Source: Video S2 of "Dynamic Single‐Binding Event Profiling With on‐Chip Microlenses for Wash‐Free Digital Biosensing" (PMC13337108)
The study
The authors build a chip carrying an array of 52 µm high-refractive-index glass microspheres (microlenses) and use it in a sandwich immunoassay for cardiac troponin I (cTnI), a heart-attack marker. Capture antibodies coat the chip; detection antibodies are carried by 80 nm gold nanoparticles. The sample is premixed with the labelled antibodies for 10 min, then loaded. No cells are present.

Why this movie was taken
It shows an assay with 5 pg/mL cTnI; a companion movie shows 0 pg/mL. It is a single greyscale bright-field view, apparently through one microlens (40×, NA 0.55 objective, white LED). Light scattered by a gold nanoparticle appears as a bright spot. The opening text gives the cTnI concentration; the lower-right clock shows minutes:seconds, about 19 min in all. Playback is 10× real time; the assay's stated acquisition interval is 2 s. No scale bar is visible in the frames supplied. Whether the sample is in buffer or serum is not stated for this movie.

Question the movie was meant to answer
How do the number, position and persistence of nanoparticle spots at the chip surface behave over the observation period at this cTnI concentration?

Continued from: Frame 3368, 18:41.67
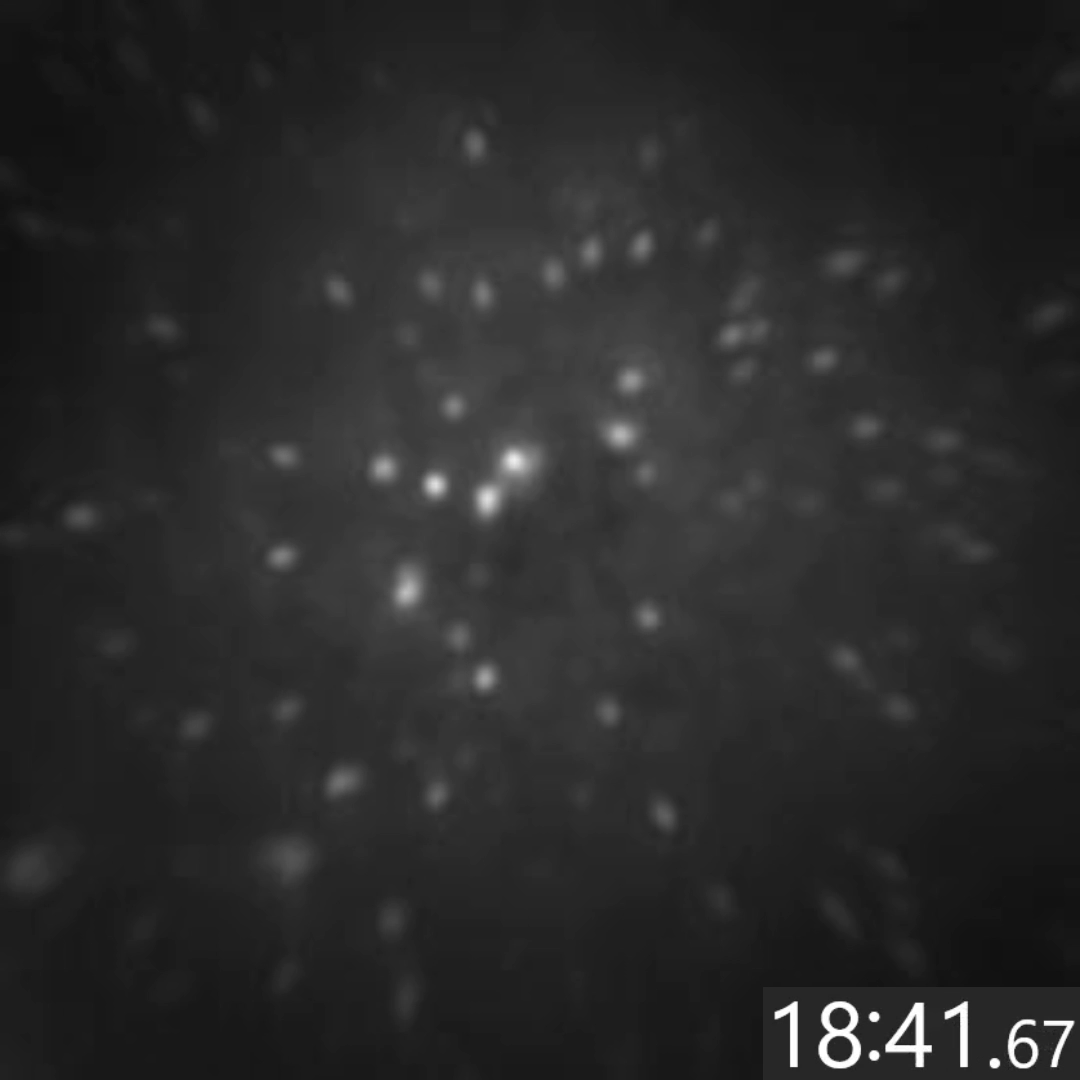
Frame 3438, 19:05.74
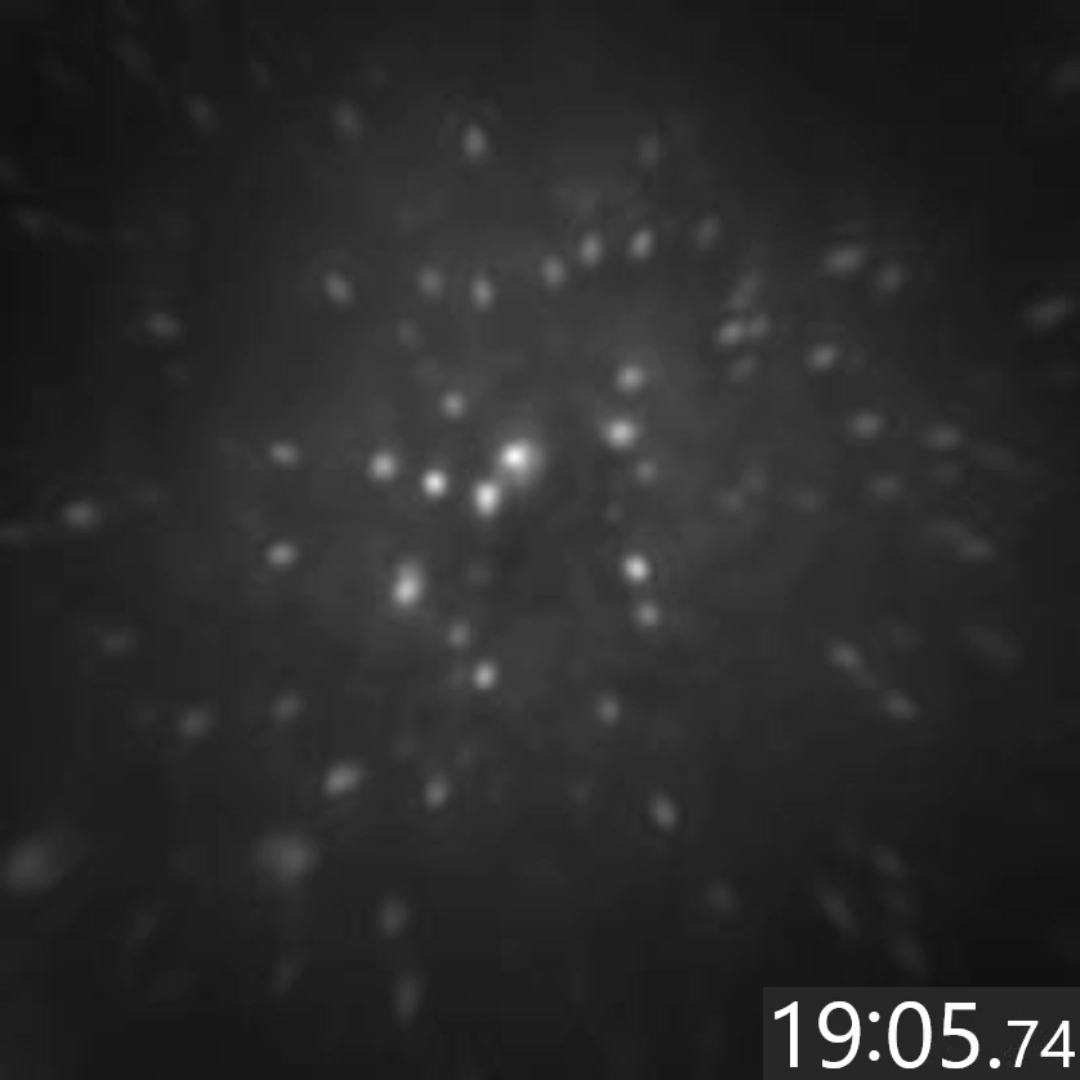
The surface is still capturing nanoparticles as the record passes 19 minutes. The bright newcomer beside the central signal stays for all 24 s, while visitors seen earlier were gone by the next acquisition, so it now looks held, though minutes would be needed for confidence. Its broad flank also lasts, becoming a rounder halo, so movement during a single exposure no longer explains it. A small gold cluster, or a second particle nearby and slightly out of focus, fits better.

Another compact particle lands right of the dark centre, just above an older spot, by 18:45 and holds its place for 20 s. A spot in the upper left is seen only at 19:05, so its hold is untested. The older particles shift slightly together, as stage drift would produce, and none clearly leaves.

Capture therefore shows no plateau, so this count reflects elapsed time as well as cTnI, and specificity still rests on the 0 pg/mL comparison.

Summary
This assay makes molecular capture countable: cTnI bridges an antibody on a gold nanoparticle and an antibody on the chip, holding the particle where it can scatter light. About twenty clear spots were already present at 0:00. Nanoparticles then arrived at scattered positions, mostly as single steps: about 33 clear spots were visible by 4:27, 60 by 11:41 and 80 by 19:05. These counts depend on the contrast required, and neighbours blur together. Bright, well-separated arrivals came at about two per minute throughout, with no plateau and no acceleration. Supply by diffusion alone from a freshly loaded sample should slow with time, so settling, mixing or a binding-limited step may contribute; in a related one-step gold-particle assay, transport by diffusion was limiting at low analyte (PMC12903848). No clearly followed held particle left, as slow-releasing sandwiches should behave. Visitors, such as those at 4:25, 4:27 and 16:37, each lasted a single 2 s acquisition. The initially empty dark centre gained a lasting signal by 7:10, then bright neighbours from about 16:21, at 17:46 and at 18:41. A shared dimming of the inner spots at 15:47 was a focus step, not release.

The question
The movie answers the question for number, position and persistence. The acquisitions at 0:00, 4:27, 11:41 and 19:05 record a three- to fourfold rise, with arrivals spread across the lens view rather than growing from one site. Persistence is well supported: the left-of-centre spot and the close pair remain from 0:00 to 19:05, while the 4:25–4:27 pair shows a visitor passing. Late arrivals are tested only briefly, and contacts much shorter than 2 s could be missed. The companion 0 pg/mL movie supplies the missing contrast. About six spots are held there from the start and, by the same measurement, no clear lasting arrival is added in nearly 19 min, although particles are caught passing in tens of positions per minute. Most of the lasting gain at 5 pg/mL therefore probably depends on cTnI. That is one lens view per condition, with different brightness and background, so replicates with matched imaging are needed before any individual spot, or the spots present at 0:00, can be called specific.

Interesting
1. Arrivals may approach or exceed the available cTnI. At 5 pg/mL without dilution, I estimate that diffusion plus settling could deliver at most about forty cTnI-carrying particles to a 52 µm circle in 19 min, close to the number of bright, separate arrivals and below the total gain if faint spots are included. The blank argues against ordinary nonspecific sticking as the whole explanation; mixing in the liquid, or a larger field than assumed, could help. Confidence is low because field size and dilution are unknown. Test with a scale calibration, excess free cTnI antibody and replicate blanks.

2. Some held signals are broad or elongated and change shape, notably at lower left from about 12:45 and near the centre. They could be small gold clusters, close neighbours or particles moving on loose tethers. Two bright central arrivals were preceded by a blurred signal: one sharpened over about 20 s from 16:21, and another landed at 18:41 after a roaming glow. Much of the slow brightening of central spots is probably focus, so brightness alone should not be read as particle number. Test with faster, focus-locked imaging and electron microscopy of the same sites.

3. Brief visitors and long-held particles look like distinct classes: visitors last a few seconds at most in either movie, held particles last minutes. Visitors are far rarer in the 5 pg/mL movie than in the blank, which cTnI alone should not cause; exposure or visibility may differ. Confidence is modest. Test by measuring residence-time distributions with identical imaging across cTnI doses and on chips lacking capture antibody.

